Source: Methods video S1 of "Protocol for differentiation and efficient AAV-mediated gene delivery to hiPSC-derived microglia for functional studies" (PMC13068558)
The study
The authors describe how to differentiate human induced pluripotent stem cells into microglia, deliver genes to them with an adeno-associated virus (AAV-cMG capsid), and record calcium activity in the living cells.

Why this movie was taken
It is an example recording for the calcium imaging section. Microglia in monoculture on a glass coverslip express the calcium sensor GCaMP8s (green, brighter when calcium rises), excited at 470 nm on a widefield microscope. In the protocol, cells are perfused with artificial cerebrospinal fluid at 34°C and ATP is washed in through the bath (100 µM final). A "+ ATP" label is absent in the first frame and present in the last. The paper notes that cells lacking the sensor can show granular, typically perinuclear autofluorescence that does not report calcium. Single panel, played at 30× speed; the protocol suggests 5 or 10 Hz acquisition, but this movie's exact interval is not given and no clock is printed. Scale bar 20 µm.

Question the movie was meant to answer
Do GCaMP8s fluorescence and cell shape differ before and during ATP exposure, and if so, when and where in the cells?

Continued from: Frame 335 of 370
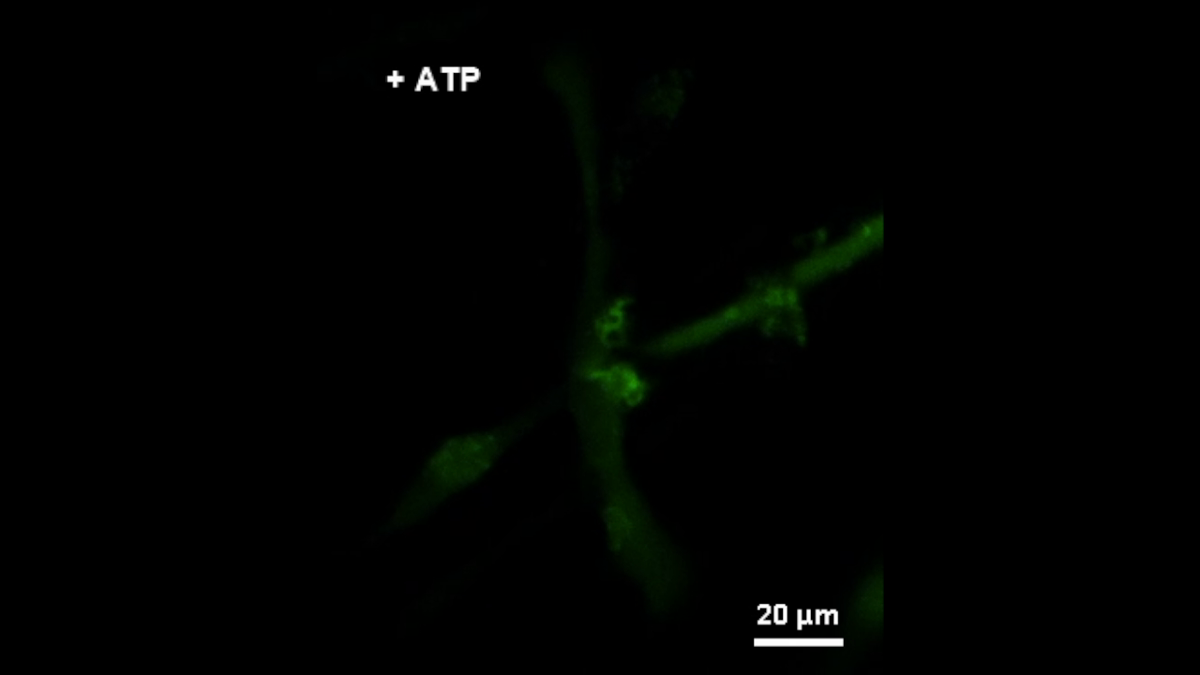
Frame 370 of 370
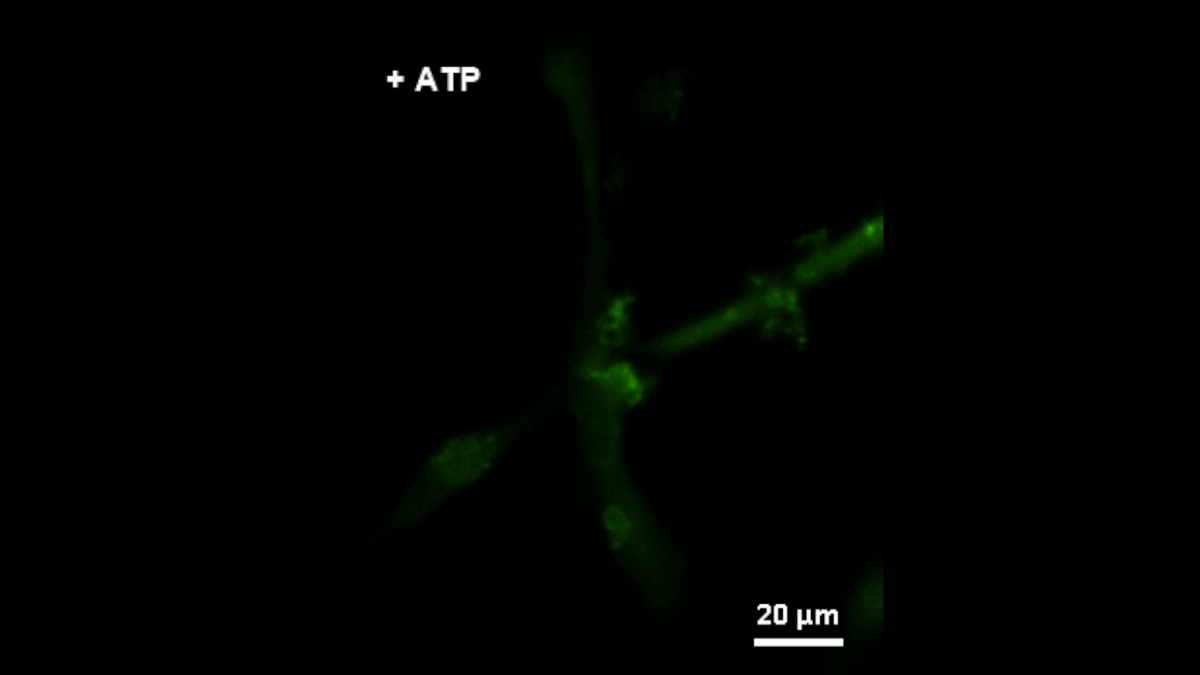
The elongated microglia is still turning over its cortical folds at the end of the recording, although its middle is back at baseline brightness; only its far ends remain brighter than before ATP. The fold on its lower process sharpens by mid-interval into an outlined ring about 6 µm across, with a dimmer centre and a small lobe below. Actin probably raised a circular ruffle there, a possible early macropinocytic cup. The older ruffles take different courses: the second's S-shaped folds gather into a compact streak, while the first sends out a faint spike and its small ring loses definition, without showing whether fluid was internalised.

The neighbour's curled protrusion lengthens into a branched strand, and a spot near the edge of view on its process becomes steadily brighter, either a fold, a granule or a local calcium rise. Small new lobes appear beside its granular cluster. The cluster itself has faded by about 30% since the start, in step with the granules of a neighbouring cell, which still fits autofluorescence, with ruffling membrane next to it.

Overall, ATP is followed by a slow, reversible cell-wide calcium rise in one cell and by ruffling that begins during that rise and outlasts it. The neighbour ruffles without a detectable calcium rise. Very brief transients could be missed, and one recording without a vehicle control cannot prove ATP caused either response.

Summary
Microglia detect extracellular ATP as a damage signal. In other preparations, P2X channels admit calcium, while P2Y receptors can release stored calcium and direct actin assembly; GCaMP8s reports only the calcium part.

Before ATP (frames 1–162), the elongated cell stays dim and stable. Its neighbour's process shifts in brightness, retracts a few micrometres at its tip and briefly grows a side knob, so some activity is spontaneous. The ATP label appears at frame 163. From about frame 170 the whole elongated cell brightens slowly, peaks near frames 222–232 at roughly 1.7 times baseline in its middle, and returns to baseline there by about 305–335; its lower end recovers later and incompletely. Ruffling begins during the rise: a shoulder by about 195–200 and a second fold by about 230. Both become lobed, cup-like ruffles by 268–299, probably through branched actin assembly. The neighbour sends out a protrusion from about 258, and a third fold on the elongated cell, appearing by about 320, becomes a ring by 350. The folds keep reshaping to the end. With no clock or known frame interval, delays cannot be given in seconds.

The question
Yes, both differ, though not in the same cells. Fluorescence: the elongated cell shows a slow, reversible rise in all its parts, beginning roughly ten frames after the label. Light summed over the cell outside its ruffles nearly doubles, and two other cells stay level, so cytoplasm shifting or lamp changes do not explain it; a cell-wide calcium rise does, with focus perhaps adding a little. The neighbour and granular cells show no such rise. In the companion recording, a cell also brightens throughout, about 2.4-fold in its body, within some 20 frames of its ATP label. Shape: frames 1–162 show mostly smooth outlines and limited motion, whereas frames 200–370 show persistent ruffles at three sites on the elongated cell and new protrusions on its neighbour. The folds stay bright after the body's signal has fallen, so thicker, folded cytoplasm probably explains much of their brightness, although local calcium entry remains possible. ATP probably drives both responses, but without a vehicle control or repeat cells the movie cannot prove it.

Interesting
1. The first ruffle grows where the elongated cell already carries a faint ridge in frame 1, and the ridge is again prominent at 299 and 370. Existing cortical folds may seed ATP-driven ruffles. Confidence is low to moderate, with one site and some focus drift. An actin reporter imaged before and after ATP in many cells would test this.

2. Ruffling starts on the rising calcium signal but continues after it subsides, a third site opens when calcium in the cell's middle is nearly back to baseline, and the neighbour ruffles with no detectable rise. Calcium may accompany the shape change without sustaining it. In other human iPSC-derived microglia, migration toward ADP persisted with intracellular calcium chelators and depended on cyclic AMP (PMC12424127). The timing is fairly certain here; independence is a guess. Chelating calcium before ATP, with a calcium-insensitive fluorophore for shape, would test it.

3. The cells form rings around dark centres, which may be macropinocytic cups. The rings are clear, but uptake and pathway are guesses. Fluorescent dextran would test uptake and P2Y12 blockers the receptor. In macrophages, PI3-kinase inhibition leaves ruffling largely intact but blocks sealing (PMC8355319), so that drug should be scored for closed vesicles and not for ruffles.

